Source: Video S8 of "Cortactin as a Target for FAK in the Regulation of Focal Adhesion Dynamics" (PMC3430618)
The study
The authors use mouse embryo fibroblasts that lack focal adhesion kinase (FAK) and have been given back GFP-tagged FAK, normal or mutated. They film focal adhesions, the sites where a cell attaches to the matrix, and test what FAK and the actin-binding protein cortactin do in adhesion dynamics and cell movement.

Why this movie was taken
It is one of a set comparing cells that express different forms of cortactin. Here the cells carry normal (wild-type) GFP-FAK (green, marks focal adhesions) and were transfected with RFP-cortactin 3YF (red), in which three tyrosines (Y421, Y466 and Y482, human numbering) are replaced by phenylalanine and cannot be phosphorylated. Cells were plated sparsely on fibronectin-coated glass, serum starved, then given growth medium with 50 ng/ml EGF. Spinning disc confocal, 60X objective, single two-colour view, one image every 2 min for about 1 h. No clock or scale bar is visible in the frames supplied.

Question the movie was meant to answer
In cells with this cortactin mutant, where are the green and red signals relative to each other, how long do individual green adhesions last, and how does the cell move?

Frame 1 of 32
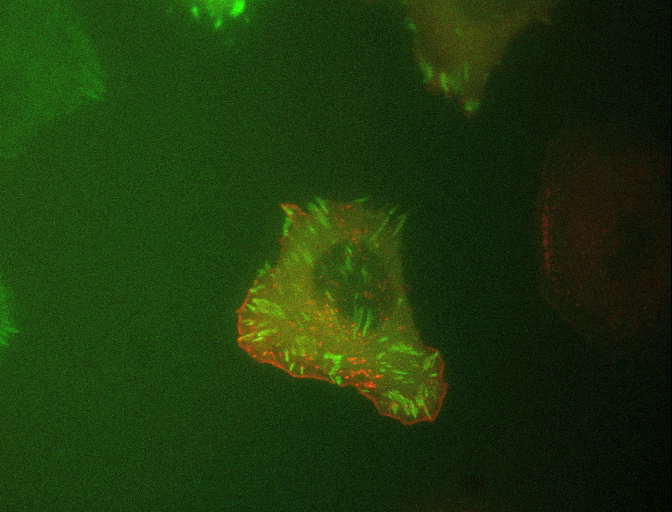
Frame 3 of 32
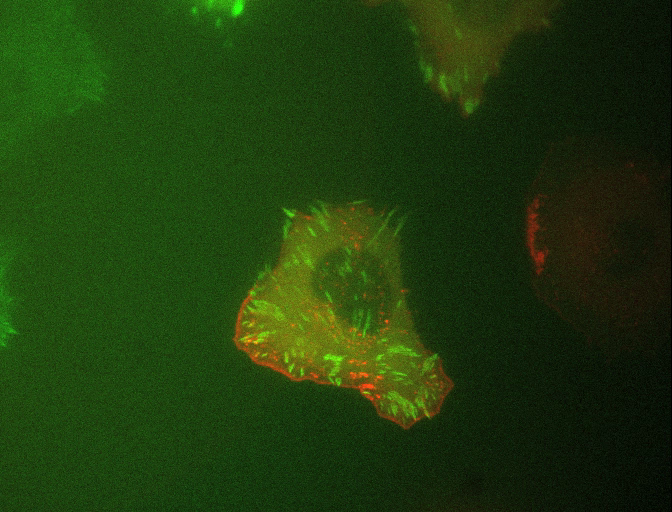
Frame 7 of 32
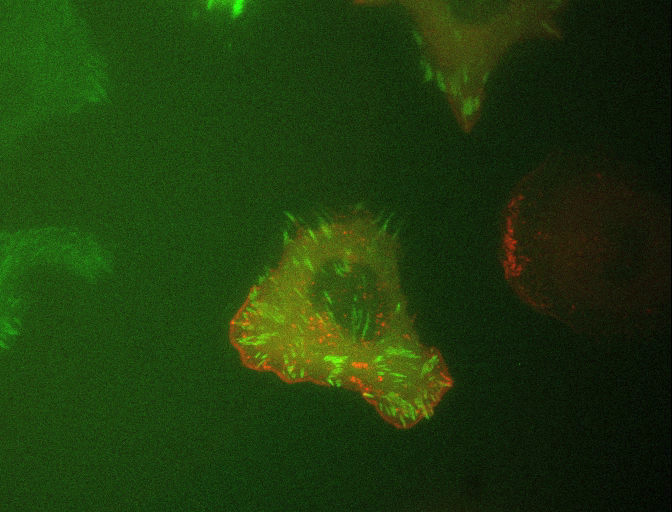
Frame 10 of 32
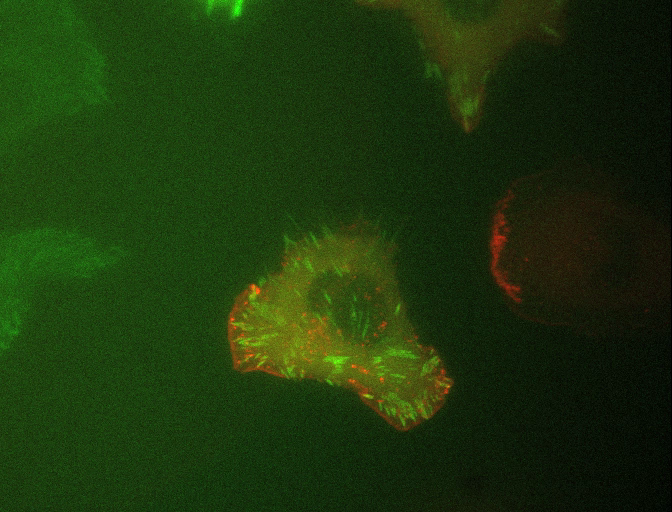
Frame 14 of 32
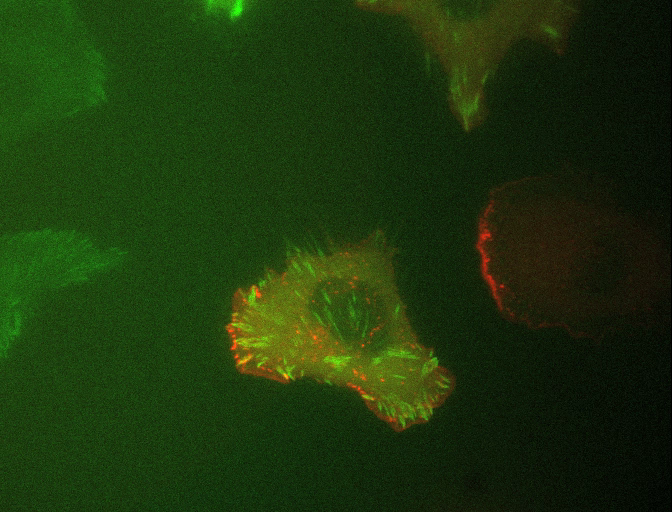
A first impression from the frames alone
Motility of separate cells seems to decline together after an early active phase. Seen: several cells that do not touch do most of their net movement in the first third to half of the movie. The fan-shaped neighbour extends mainly in frames 4-9 and then holds. The pointed neighbour's tip extends mainly in frames 1-8 and then stalls. The cortactin-rimmed neighbour advances fastest at the start and only creeps by the end. The central cell's rear withdraws fastest from about frame 4 to frame 14. The notes describe some of these slowdowns one cell at a time but do not link them. Established: EGF responses commonly peak and then adapt as receptors are internalised. Inference: the field may share a decaying stimulus, so adhesion lifetimes measured early and late in one movie may not be equivalent. Light damage, cooling or coincidence among four cells could give the same pattern. The time of EGF addition relative to frame 1 is not given.

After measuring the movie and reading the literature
Three of five cells slow, not all
In this one-hour film three of five measurable cells move most at the start, but one is mixed, one becomes active late, and only one of five related films clearly slows, so a shared fading growth-factor signal is not shown.

The decisive tests are missing: no film without EGF, none with EGF added midway, none at lower light, and the delay between EGF and frame 1 is not given. What follows is what the pixels allow.

Fibroblasts given fresh medium and EGF may move strongly at first and then settle. The first reader saw four cells in one field do this and suggested a shared, fading stimulus.

Three of five measurable cells do move most early. The cell with a cortactin-rich rim advances its front at 5.2, 2.8 and 1.5 px per frame in successive thirds, a smooth decay, although its nucleus seems to move most in the middle third. The central cell withdraws its rear mainly before frame 14, and its outline change falls, through less retraction and not less protrusion. The fan-shaped cell extends in one burst at frames 3-7. The pointed cell is mixed: its tip steps out by frame 8, a second lobe keeps extending and its total outline activity is flat. Debris and brightness are stable.

The fifth cell goes the other way. At upper left, not in the reader's list, a new protrusion grows from about frame 15 to 29; a second cell entering there is not excluded. The central cell also makes a new spike late.

Five sibling movies with the same stated EGF treatment were opened. One (S12) clearly loses outline activity, two (S1, S3) lean that way weakly, and two (S6, S7) do not. They carry different constructs, so this weakens a general decay but cannot exclude one in 3YF cells.

The reader's practical point has some support. The 10-min persistence of the adhesion pattern rises from 0.59 to about 0.76 in the central cell, in two separate lobes but not under the nucleus, and from 0.54 to about 0.62 in the pointed cell, while one-frame correlation in the central cell does not rise. Only one of five sibling movies (S1) shows such a rise. Individual lifetimes were not tracked.

The paper's figures for this experiment give an image series and one mean lifetime and speed per condition, with no early-late comparison in what I read.

I favour intermittent movement of individual cells that falls early in three of five (about 50%), with EGF adaptation next (about 25%), and light, crowding and cooling less likely. Independence is inferred, not shown, and the cause cannot be told from these films.

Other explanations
1. Decaying response to EGF and fresh serum, about 25%. For: imaging began after EGF medium was added; smooth slowing of the rimmed front; 3 of 5 cells. Against: late activity at upper left, S6 and S7 not slowing. Cells can differ in construct, expression and receptor level, so this does not exclude it. Needs EGF-free and mid-movie addition; neither exists here.
2. Light damage from mercury-lamp imaging, about 8%. For: sequential GFP and RFP exposure. Against: no clear bleaching in S8, new protrusions late; S3, whose mean green fell from 25.1 to 16.0, slowed only weakly. Needs a dose series; not available.
3. Crowding as main cause, about 7%, for the rimmed cell only. For: gap to the central cell falls from 113 to 34 px. Against: slowing starts while the gap is near 100 px, and no contact is seen.
4. Cooling or disturbance of medium, about 5%. Stage stated as 37 C, no record; not testable.
5. Drift, splice or bleaching, about 1%: debris, frame differences and brightness are steady. 
About 4% is left for causes not listed.

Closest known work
Nearest opened: PMC3430618 (source). Same movie and condition; reports whole-hour mean lifetime and speed. What is left as new is only the early-late description of this one field. 
PMC3245448 (opened, keyword passages): phosphorylation-incompetent cortactin slows HT1080 migration; same kind of mutant, but mean speeds and no decline after EGF in the passages read. 
PMC2653743 (opened, keyword passages): ErbB2 signalling through Src-FAK regulates adhesion turnover; links receptor signal to adhesion stability, but is not a time course of neighbouring cells after EGF. 
PMC3914813 (abstract opening only): lamellipodia form and retract repeatedly, often without external cue; fits the intermittent-episode reading. 
PMC10620154 (abstract opening only): light damage measured on mitosis, not migration. 
That EGF responses peak and adapt is established knowledge; I found no opened paper that shows it for fibroblast motility.

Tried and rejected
Drift, bleaching and display change as causes. Automatic outline of the upper-left cell (2.25, 2.85, 2.84, no decline) rejected as too unstable and replaced by local intensity. Fan area inflated by border and background, so the tip is used. Rimmed centroid (net 33.4, 24.1, 18.2 px) biased because the cell is cut by the border, so the front is used. S7 'round' outline merged with its neighbour and is not counted. S7 and S3 outlines touch the crop or image border in some frames. Noise as cause of the rising adhesion correlation rejected. In S3 and S12 one-frame correlation falls with time, so their flat 10-min values could hide a small rise. Literature searches for the EGF time course and lamp damage to migration gave no direct precedent.

